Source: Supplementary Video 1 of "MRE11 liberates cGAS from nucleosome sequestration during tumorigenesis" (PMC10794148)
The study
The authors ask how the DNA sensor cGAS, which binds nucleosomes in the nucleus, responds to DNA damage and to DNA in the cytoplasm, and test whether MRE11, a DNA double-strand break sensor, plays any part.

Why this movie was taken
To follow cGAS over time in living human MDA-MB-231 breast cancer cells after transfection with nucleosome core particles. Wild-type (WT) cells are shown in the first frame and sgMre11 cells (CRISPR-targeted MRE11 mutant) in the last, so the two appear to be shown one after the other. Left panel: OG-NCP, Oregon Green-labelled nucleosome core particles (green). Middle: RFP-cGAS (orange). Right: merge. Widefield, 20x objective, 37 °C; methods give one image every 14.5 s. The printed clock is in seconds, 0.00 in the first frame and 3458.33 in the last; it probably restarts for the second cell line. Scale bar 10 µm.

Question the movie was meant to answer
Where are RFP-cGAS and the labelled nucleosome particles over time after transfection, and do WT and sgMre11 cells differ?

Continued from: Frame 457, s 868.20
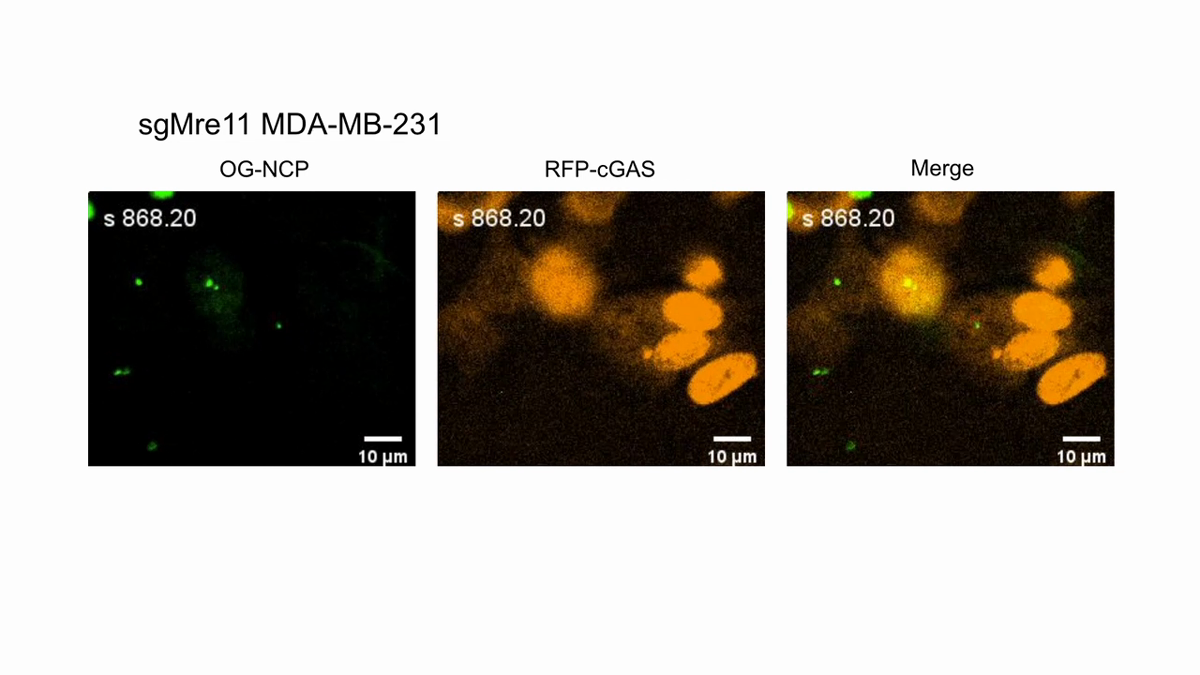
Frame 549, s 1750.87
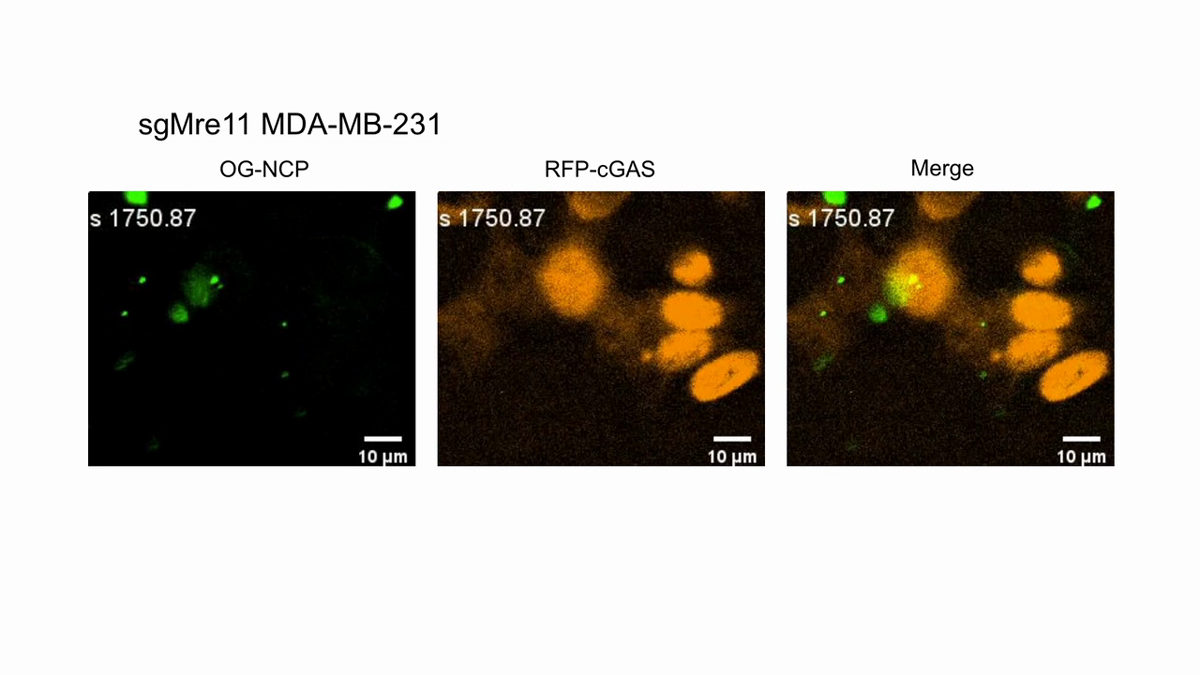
The sgMre11 cells keep cGAS diffuse and mainly nuclear through 1751 s, even as more labelled nucleosome material comes into view. The two OG-NCP spots over the blurred, round cell persist throughout without visible RFP-cGAS foci, although that bright nucleus could still hide weak ones. Particles newly visible from about 1172 s, including one among the weakly RFP-positive cells, lie against dim RFP, where a WT-like focus would show, and lack one. Time near cells alone therefore has not visibly recruited cGAS, perhaps because the particles remain outside cells or in endosomes. WT cells first gained foci from about 1830–1870 s, so an MRE11 effect still cannot be claimed.

Beside the round cell, a faint OG-NCP haze becomes a compact body about 5 µm across by 1592 s, with no RFP-cGAS counterpart. It is probably a particle aggregate or labelled debris settling into focus, though material gathering together could look similar. The haze over the cell now lies off-centre from its RFP, making simple RFP bleed-through unlikely. The possible micronucleus remains beside its nucleus.

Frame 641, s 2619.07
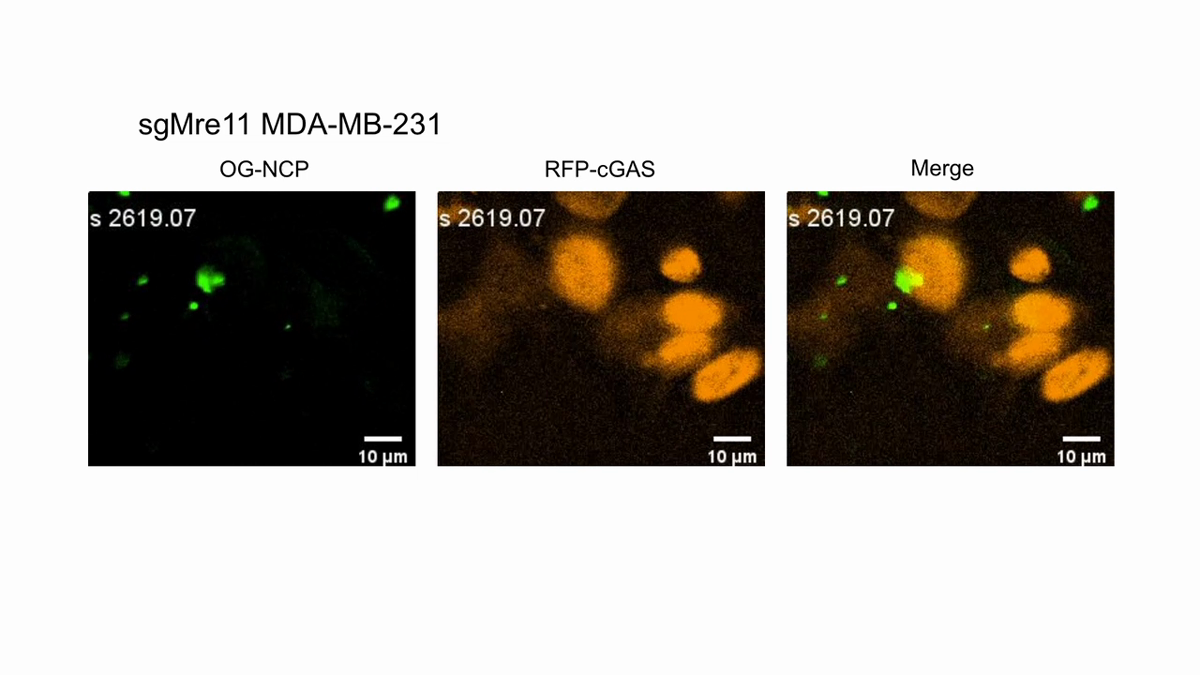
The sgMre11 cells keep cGAS diffuse and mainly nuclear through 2619 s, past the clock times when WT cells first recruited it. A large OG-NCP cluster, about 8 µm across, is now bright at the margin of the rounded cell. Its outer part lies off the brightest RFP, where a WT-like focus would show, and none forms; foci over the nucleus itself could still be hidden. The RFP body sharpens and shifts about 3 µm while the two older particles hardly move, so they are probably beside or above the nucleus, outside the cell or in endosomes.

The OG-NCP haze tightens gradually into this cluster, while its 5 µm neighbour shrinks to a 2–3 µm spot by 1896 s. Together these changes favour material coming into focus over fresh uptake. That small spot carries a faint, steady RFP point from about 1870 s to 2619 s. It could be weak binding, but it does not build up as WT foci did, so bleed-through or autofluorescent debris fits at least as well.

Missing strong recruitment is what an MRE11 requirement would predict, but few cells and unknown particle access leave it unproven. The possible micronucleus blurs into its nucleus by 2619 s, perhaps through focus.

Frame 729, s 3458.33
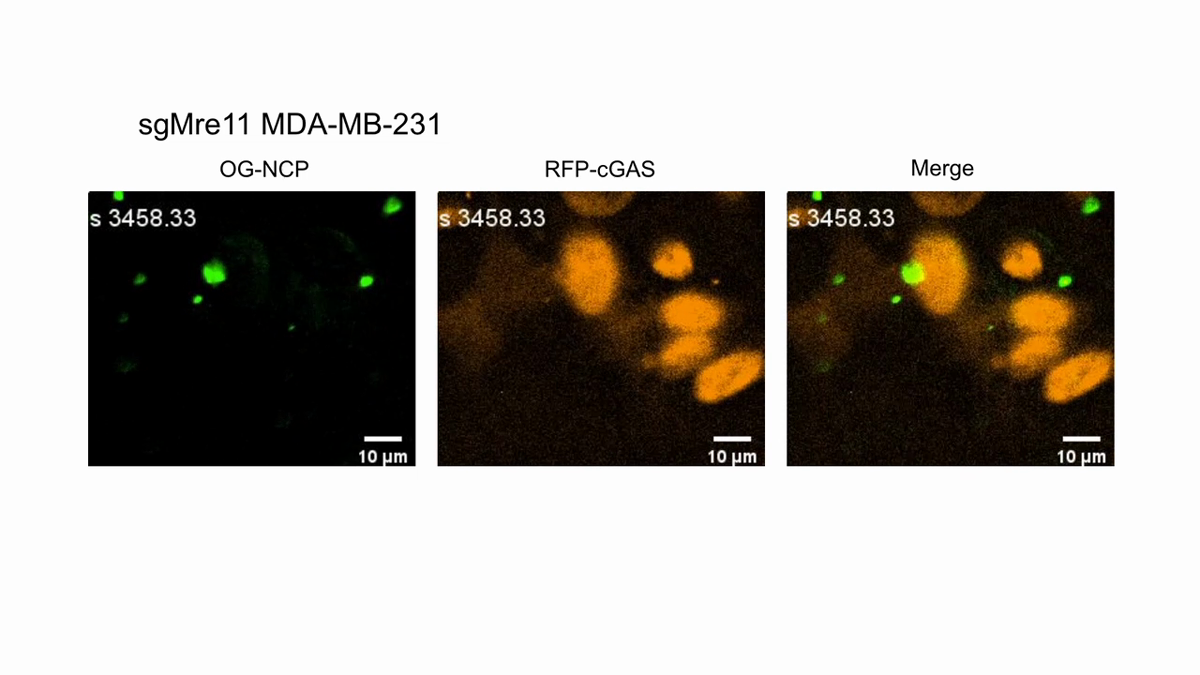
The sgMre11 cells end with cGAS still diffuse and mainly nuclear, without the strong foci WT cells formed by this time. The large OG-NCP cluster rounds up to about 6 µm at the margin of its nucleus, where RFP-cGAS shows only a dim shoulder and no focus. Its small neighbour keeps the same faint RFP point without strengthening.

The apparent exception is a bright particle that comes to rest roughly 10 µm from the isolated nucleus. Labelled debris is drifting here: one particle crosses the field from about 2810 s, blurs over the clustered nuclei and is gone by 2890 s. The resting particle then enters at about 2945 s, still moving, and settles by about 2985 s. Its RFP point travels with it, is at full strength by 2964 s and does not grow through 3458 s. It was therefore carried in, as bleed-through, autofluorescence or RFP-bearing debris, and is not a cell recruiting cGAS in place. WT foci instead formed on particles already held by the cell and became about twice as bright as the nuclear signal around them.

Recruitment is therefore weaker in the mutants shown, consistent with MRE11 helping cGAS reach or engage nucleosomal DNA, perhaps by freeing it from chromatin. Few cells, uncertain particle entry, bright nuclei that could hide foci and no rescue prevent proof, and cGAMP remains unmeasured.

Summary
MDA-MB-231 cells keep cGAS mainly in the nucleus, where, from other work, histone binding holds it inactive (PMC8783940). In WT cells at 0 s, RFP-cGAS fills the nuclei smoothly and few OG-NCP particles are present. Two particles persist over one cell through 1317 s without clear cGAS foci. cGAS builds on one of them from about 1830 s, over two to three minutes, and a particle in the larger neighbouring cell has a focus by 2055 s. A third, dim cell shows an RFP-cGAS patch from 1867 s that fades by about 2800 s and may be debris. In the larger neighbour, a newcomer merges with the outer particle by about 2470 s, and cGAS gathers there from about 2822 s as its label drops. Its two foci stay about 2–2.4 µm wide to 3458 s, but one loses detectable OG-NCP and the other moves 1.5–2 µm off its particle. Most cGAS stays diffuse, and other particles recruit little.

In sgMre11 cells, cGAS also begins nuclear and stays diffuse through 3458 s. A large OG-NCP cluster brightens beside one nucleus by 2619 s without a matching focus. Faint RFP points on two particles do not grow, and one of them drifted in with its particle at about 2945 s.

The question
The movie answers this partly. It clearly shows where the two signals are: cGAS is mainly nuclear in both lines, and in WT a small share joins selected particles from about 1830 s (1317 s versus 3458 s). WT foci become about twice as bright as the surrounding nuclear signal. The sgMre11 cells shown form no comparable foci (868 and 3458 s), despite large nearby particles. That difference fits MRE11 helping cGAS engage nucleosomal DNA. It is not proof: each line has one field, many mutant particles lie away from nuclei, perhaps outside cells, and mutant nuclei are shown near the display ceiling, where weak foci would be hidden. Widefield overlap cannot establish nuclear or cytoplasmic entry, and neither cGAS release from chromatin nor cGAMP is measured.

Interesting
First, WT recruitment lags particle arrival and differs between particles in one cell. Endosome rupture may control access; fairly confident in the lag for two particles, since cGAS rises on one while its label is steady and on the other while its label falls, but low in the cause. Image galectin-3 or galectin-8 with confocal z-stacks, and count only particles that have escaped.

Second, WT cGAS foci part from their label: one persists without detectable OG-NCP and another moves off its particle. cGAS may be holding unlabelled DNA or a cGAS–DNA condensate (PMC9417938). Confident in the mismatch, because a focus in the next cell stays centred and particles there do not fade; unsure of the cause. Label nucleosomal DNA and histones separately, bleach the foci to measure cGAS exchange, and compare DNA-binding-deficient cGAS.

Third, a small RFP-cGAS body beside one sgMre11 nucleus, present from 0 s without OG-NCP, resembles a micronucleus. Low to moderate confidence; a nuclear bleb is possible, and one example cannot link it to MRE11 loss. Stain DNA and the nuclear envelope, count micronuclei in both lines, and rescue with MRE11.

